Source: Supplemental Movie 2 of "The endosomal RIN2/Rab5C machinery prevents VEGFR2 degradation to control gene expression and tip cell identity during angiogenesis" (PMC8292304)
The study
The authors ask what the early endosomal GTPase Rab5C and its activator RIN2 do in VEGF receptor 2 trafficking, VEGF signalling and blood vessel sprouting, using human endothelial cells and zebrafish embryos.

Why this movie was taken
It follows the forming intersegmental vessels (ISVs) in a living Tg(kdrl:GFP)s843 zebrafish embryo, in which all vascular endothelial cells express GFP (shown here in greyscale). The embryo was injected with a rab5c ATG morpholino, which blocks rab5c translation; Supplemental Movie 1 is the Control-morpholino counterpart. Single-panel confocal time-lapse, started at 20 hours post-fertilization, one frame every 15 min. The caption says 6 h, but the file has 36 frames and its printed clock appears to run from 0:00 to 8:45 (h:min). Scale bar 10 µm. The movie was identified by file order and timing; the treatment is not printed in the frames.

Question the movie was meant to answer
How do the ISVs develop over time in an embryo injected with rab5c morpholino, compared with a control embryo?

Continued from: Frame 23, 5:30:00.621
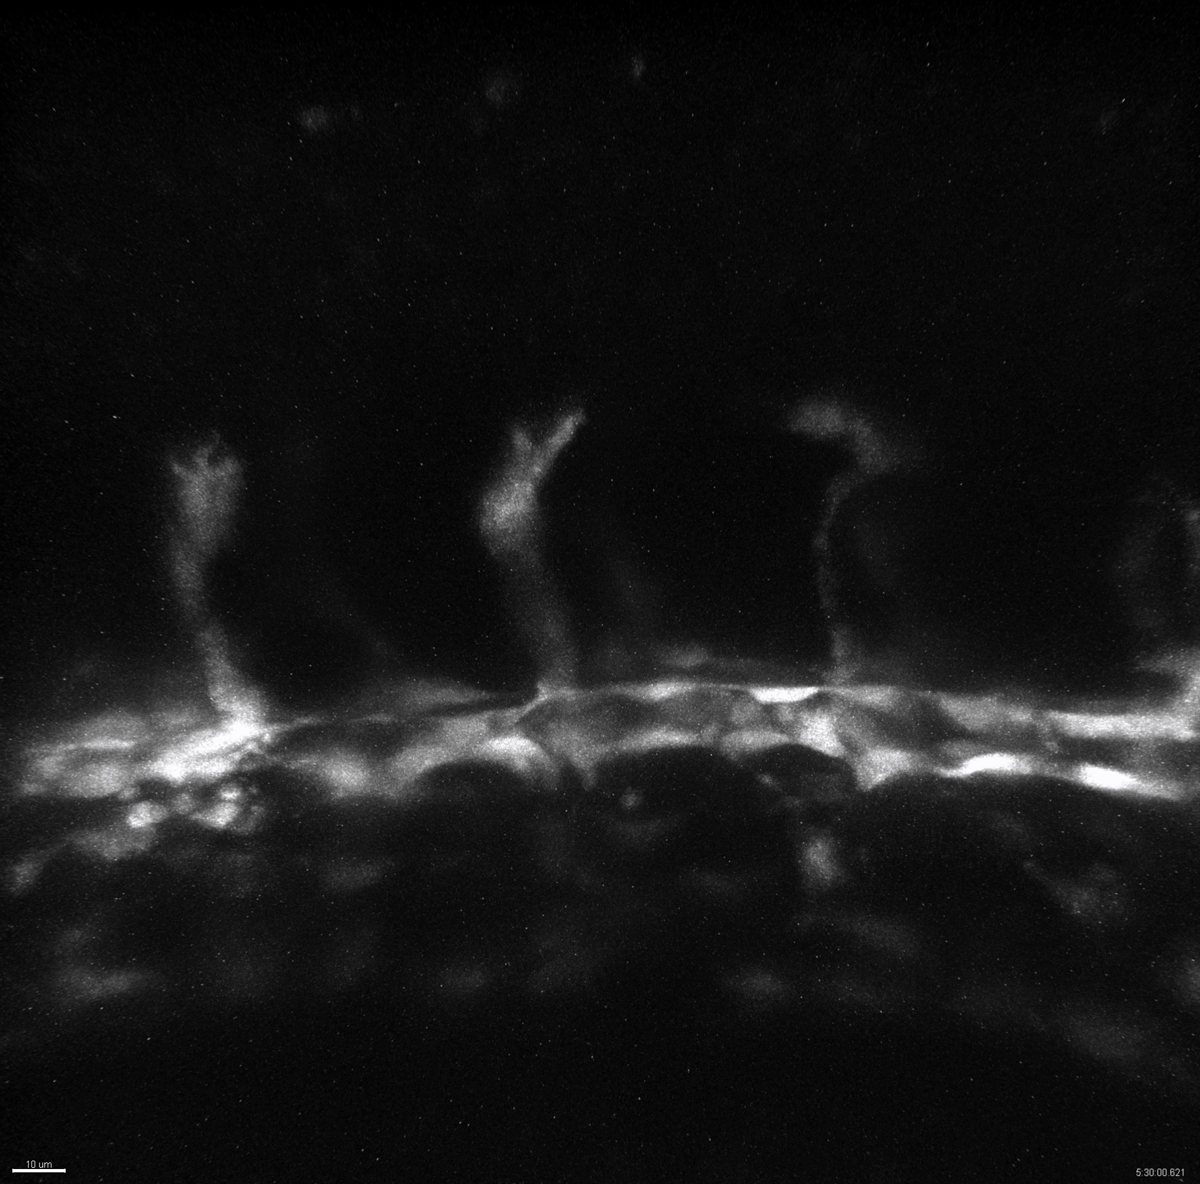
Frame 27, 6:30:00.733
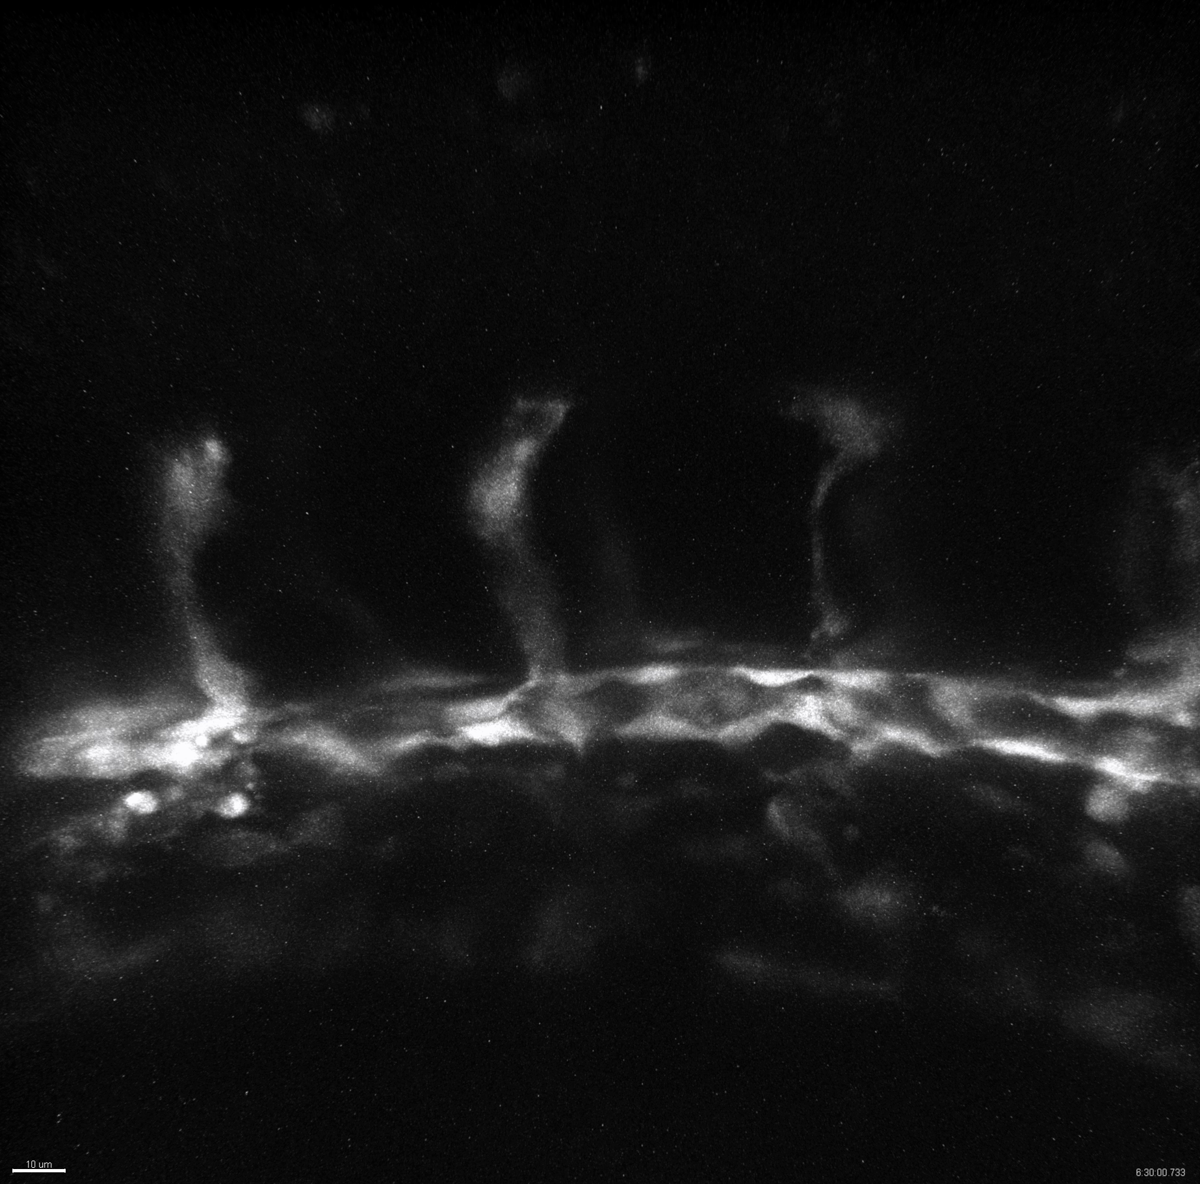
The ISVs are remodelling in place rather than climbing. The two established sprouts gain no measurable height and remain near 50 µm, so the leader has now advanced little for about three hours. The mid-field tip's shorter prong disappears, then its end opens into a small loop, perhaps rejoined protrusions or a vacuole. Its neighbour loses its crown of fine protrusions and becomes blunt. Tip cells still turn protrusions over without converting them into migration. A normal pause can still explain this, because control sprouts in Movie 1 also stay near 45–54 µm for at least three hours before climbing on. Impaired VEGFR2 signalling is equally plausible so far.

At the third site, the mid-trunk cell gathers over the strand, strengthening the tip-cell reading. The strand narrows late and ends in a small foot barely linked to the aorta, so its connection looks fragile.

Meanwhile the aorta becomes more tubular: bright floor cells flatten and the scalloped floor smooths, consistent with lumen maturation. Beneath one base, fragments resolve into two compact bodies, probably dying material. A rounded body of unknown identity appears below the floor elsewhere in the last 15 minutes.

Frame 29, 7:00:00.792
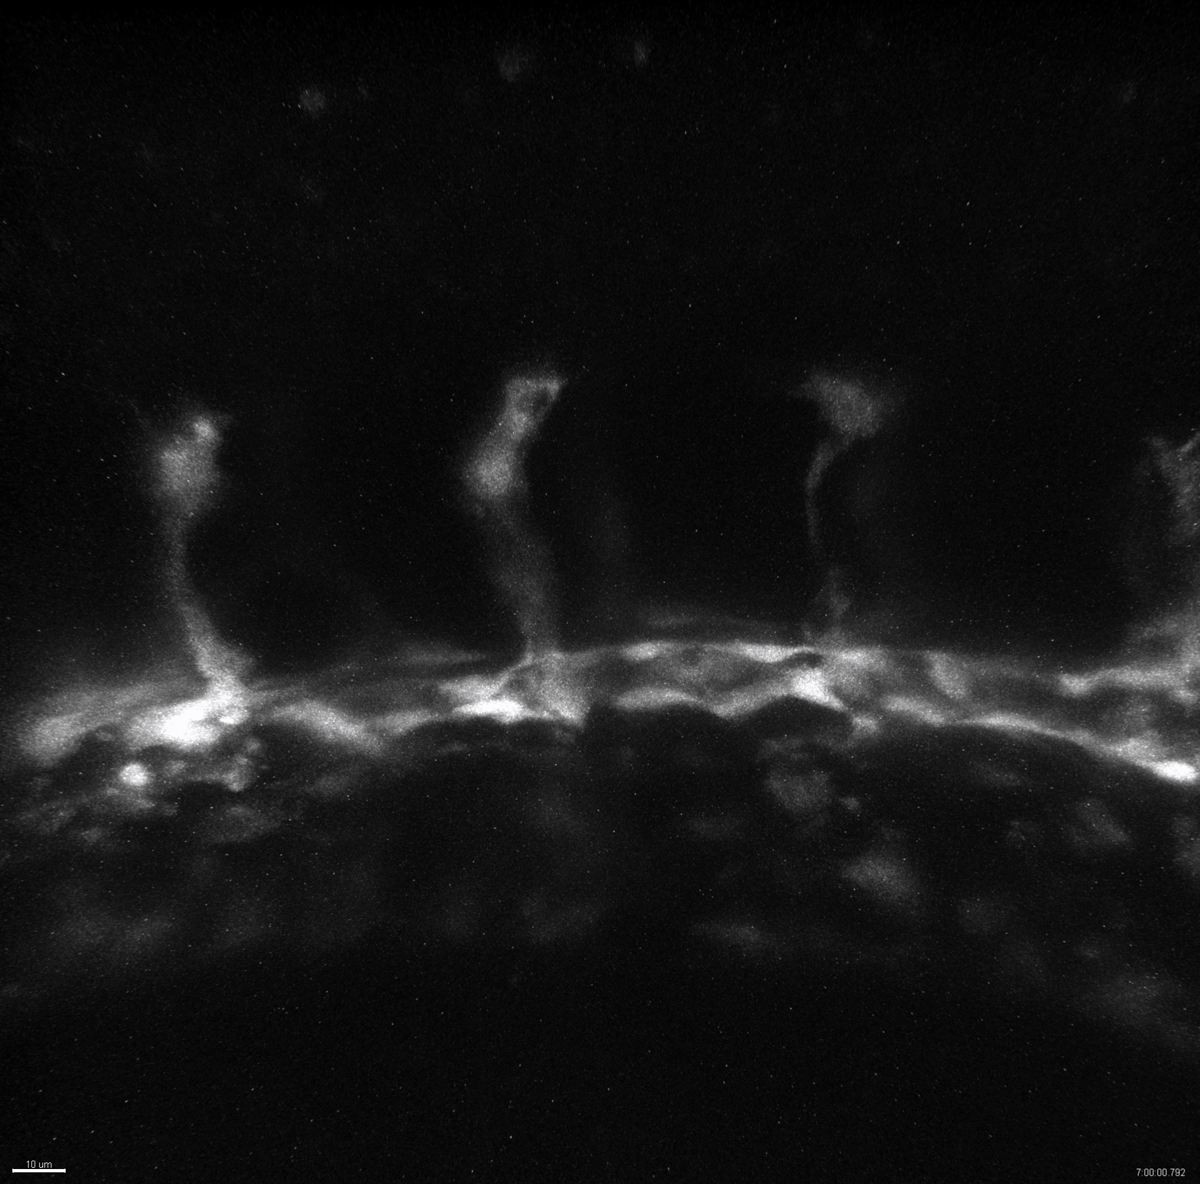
The ISVs stay stalled while their tip cells keep probing, so the defect, if there is one, lies in advancing rather than sensing. The whole trunk drifts about 4 µm dorsally. Relative to the aorta, the two established sprouts remain near 50 µm and the third site gains nothing measurable.

The blunt neighbour sends out a fine, filopodium-like process that lengthens by the end, so its loss of protrusions was temporary. Its GFP also gathers into a distal body above a thinner shaft, probably as the tip cell's soma compacts. The mid-field loop shrinks but persists, still compatible with rejoined protrusions or a vacuole. Sustained probing without progress could reflect weak VEGFR2 output or an inhibitory boundary. The leader's stall, now close to four hours, has outlasted the part of the pause recorded in the control embryo, but that pause had begun before Movie 1 started, so its full length is unknown.

At the third site, the foot spreads into a faint cone against the aorta while the strand just above dims, so the link is being remodelled.

Below the neighbour's base, one compact body breaks into a dimmer, irregular cluster, favouring dying material. The rounded body under the floor vanished within 15 minutes; its fate is unclear.

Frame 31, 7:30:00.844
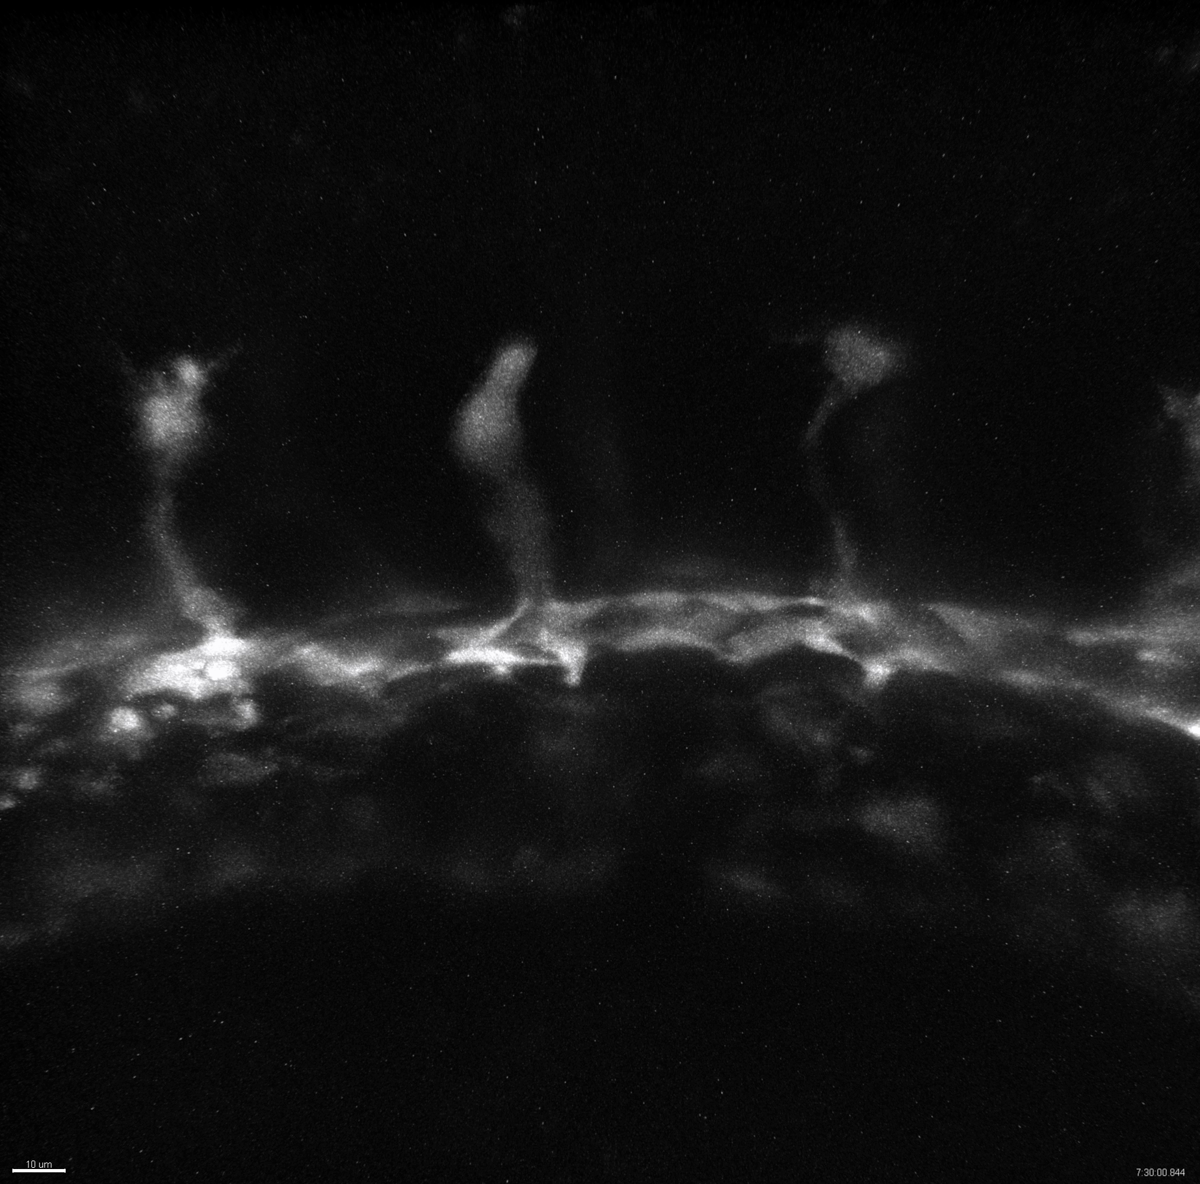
The ISVs remain stalled, and their tip cells now differ in how actively they probe. The whole trunk shifts about 9 µm dorsally, but relative to the aorta all three fronts stay near 50 µm, so this is not migration. The mid-field tip's loop fills in and the end becomes a smooth, blunt club, perhaps retracting its protrusions. Its neighbour instead holds two fine, diverging filopodia above a compact soma. Such uneven behaviour under one shared height limit fits weak VEGFR2 output or an inhibitory boundary.

At the third site, the middle of the strand nearly fades out while a thin process reaches about 15 µm from the aorta. The link may be thinning toward a break or leaving the focal plane.

Short ventral spurs sharpen on the aortic floor below two ISV bases, perhaps cells moving or anchoring ventrally, so the earlier smoothing of the floor was incomplete. Beneath the neighbour's base, small rounded bodies persist, and the bright wall above them now looks beaded, probably reflecting blebbing or engulfed debris.

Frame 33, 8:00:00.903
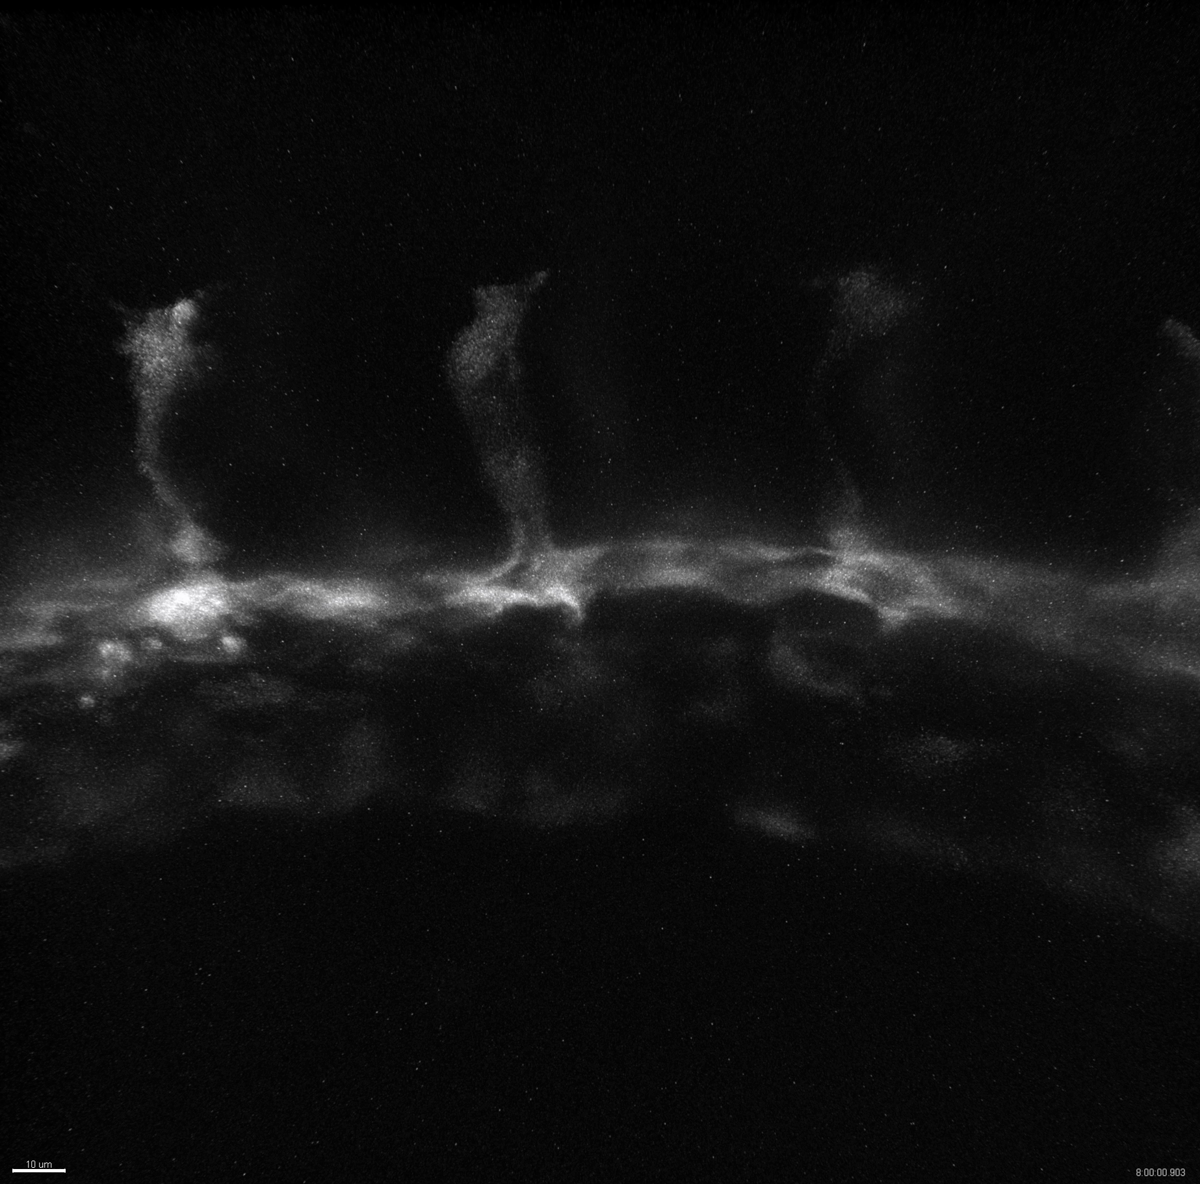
The ISVs remain stalled, but the mid-field tip cell resumes probing, so the apparent retraction I noted was temporary. Its club persists for the first 15 minutes, then opens into a broad end with a short corner and a thin, slanting process. The trunk shifts another 9 µm or so dorsally; relative to the aorta, the fronts gain at most 2–3 µm and stay near 50 µm. Continued protrusion without sustained migration still fits weak VEGFR2 output or an inhibitory boundary.

The neighbour's shaft loses visible GFP over several micrometres midway, then reappears as a thin continuous strand. This favours thinning or movement out of focus over a true break. The same caution applies to the third site's nearly invisible strand, because the whole sprout is dimmer. The neighbour's soma now tapers into its shaft, and a small swelling sits above its aortic base, perhaps stalk-cell cytoplasm.

Below the third site, a curved process borders a dark space, possibly part of forming venous endothelium. Under the neighbour, small bodies persist, consistent with lingering debris.

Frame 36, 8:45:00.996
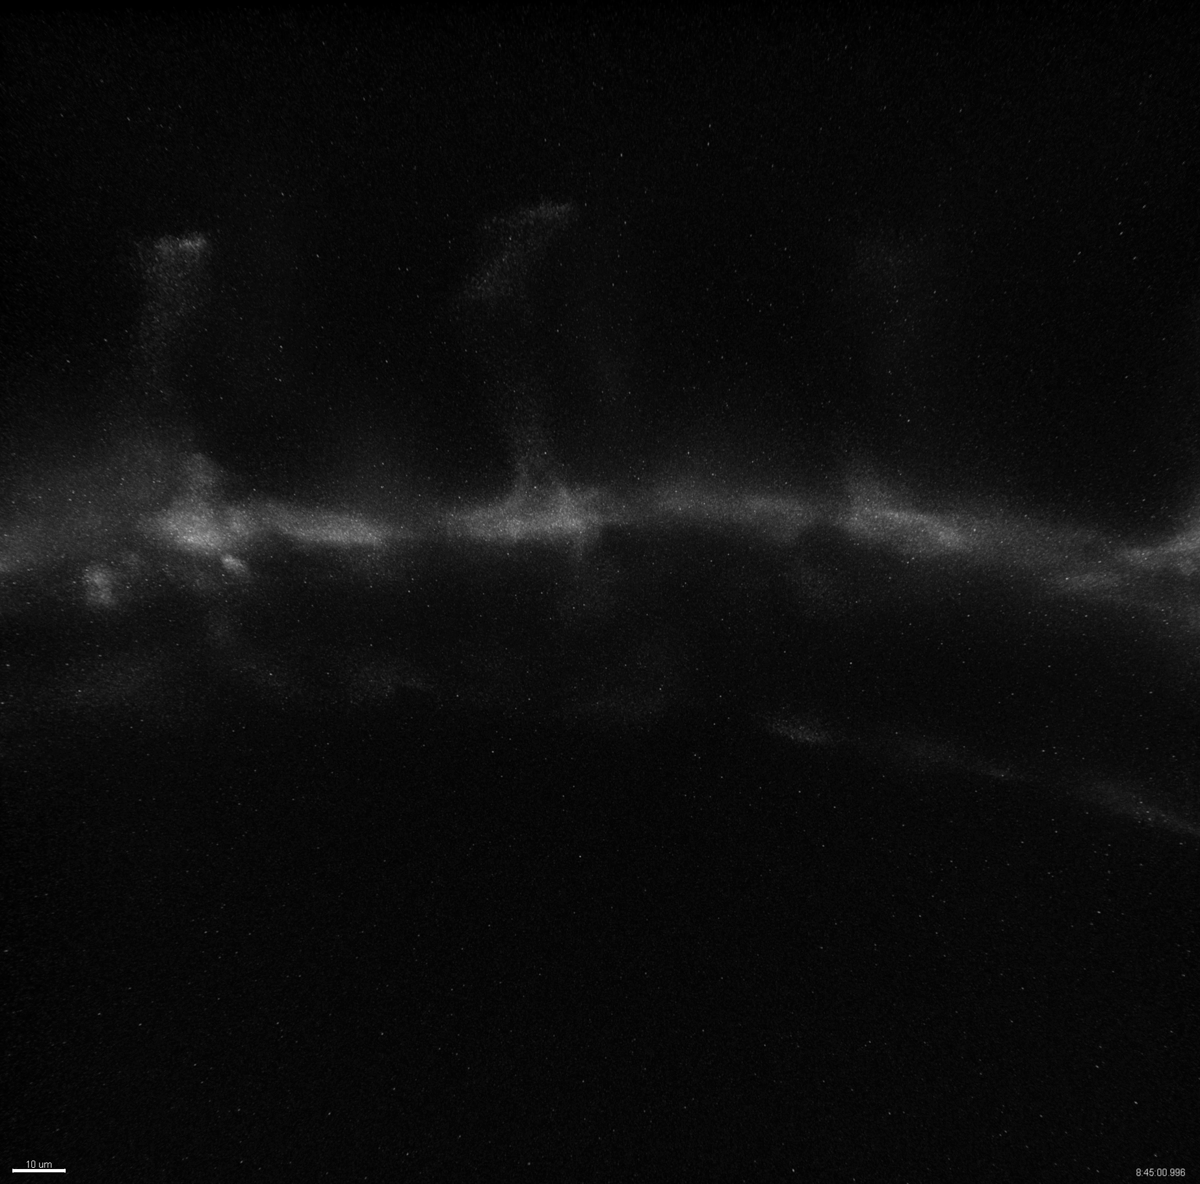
The ISVs end the recording still near mid-trunk height, with no dorsal anastomotic vessel visible. Both established sprouts stay about 50–53 µm above the aorta while the trunk drifts roughly 11 µm dorsally, so most of their apparent rise is tissue movement. The mid-field tip cell is still active: its slanting process broadens into a flat, transverse front, and its neighbour ends in a similar bright edge. Spreading sideways at a shared height fits cells meeting a boundary such as the myoseptum, although weak VEGFR2 output could leave them unable to pass it.

GFP dims and blurs in the aorta and sprouts alike, most likely because the embryo is leaving focus. The fading shafts and third sprout therefore cannot be read as regression. A few compact bodies persist beneath the neighbour's base.

Across nearly nine hours, site selection, initial invasion and probing occurred, but climbing did not resume after the leader reached about 50 µm near 3:15. Control sprouts in Movie 1 left this height and reached about 80–100 µm by 6:45, so passing mid-trunk is the step that differs. This fits impaired VEGF signalling after Rab5C loss. The control started ahead, however, so slow development remains possible, as does phototoxicity in this embryo.

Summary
Intersegmental vessels arise when Vegfa activates VEGF receptors on aortic cells. Tip cells climb between somites while Notch restrains their neighbours, and Rab5C is thought to sort internalized VEGFR2 along the way. In this morpholino-injected embryo, the aortic cord began with only short protrusions (0:00). By 1:15 the mid-field cell had started a broad process, which reached 40–45 µm by 2:30 and about 50 µm by 3:15. Its neighbour grew from about 15 to 45 µm between 3:00 and 4:00. Both were near 50 µm by 5:30, when a thin strand at the third site met a mid-trunk cell at similar height. From then to the end the fronts gained at most a few micrometres relative to the aorta, although the tips kept changing shape. Whole-trunk drift accounted for most of their apparent rise. By 8:45 the sprouts were still short and the embryo was leaving focus. Meanwhile the axial cord became narrower and more tubular.

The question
Together with its control, the movie answers partly. ISVs here start late but at regular intervals of about 55–60 µm, and their first climb is not slow: about 20–30 µm per hour. They then stay near 50 µm for 4.5–5.5 h while still probing, and none visibly connects dorsally. The control embryo (Movie 1) already has sprouts about 45 µm tall at 0:00, holds them at about 45–54 µm for at least three hours, then climbs to about 80–100 µm by 6:45, also without connecting. A hold at mid-trunk is therefore normal; what is missing here is leaving it. In another study wild-type sprouts averaged 54 µm at 25 hpf and 106 µm at 30 hpf, while a VEGFR2 inhibitor given from 20 hpf left them at 50 µm (PMC8412281). Weakened VEGFR2 signalling fits, but the movie does not measure it. In cultured endothelial cells Rab5c also drives recycling of CD93 with β1 integrin (PMC6537425), so poor adhesion is an alternative. With one embryo per condition and a control that started ahead, developmental delay is not excluded. Stage-matched embryos, longer recording and rab5c mRNA rescue are needed.

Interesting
1. A detached-looking GFP-positive cell sits about 45 µm above the aorta at 0:00, keeps that height, and a strand links to it by 5:30. It could be a tip cell on a dim tether or an independent cell that the sprout contacts. Confidence is moderate for the contact and low for the origin. Photoconversion of single cells with full z-stacks would test this.

2. Sprouts that started hours apart stop at one height, close to where control sprouts wait before climbing on. A boundary such as the myoseptum may delay all tips and block those whose VEGF drive is weak. Confidence is high for the shared height and low for the cause. Label the myoseptum, then restore Rab5C mosaically in endothelium or vary Vegfa.

3. Small bright bodies gather below one sprout base from about 4:15–4:30 and some persist to 8:45, while bright material in the wall above looks beaded at 7:30. They could be dying endothelial or blood-lineage cells. Similar compact and beaded bodies appear beneath the control aorta from about 4:30, so they need not reflect Rab5C loss or morpholino toxicity. Confidence is moderate for dying material and low for any link to the treatment. Annexin V or caspase reporters, a macrophage marker and counts across embryos would test this.

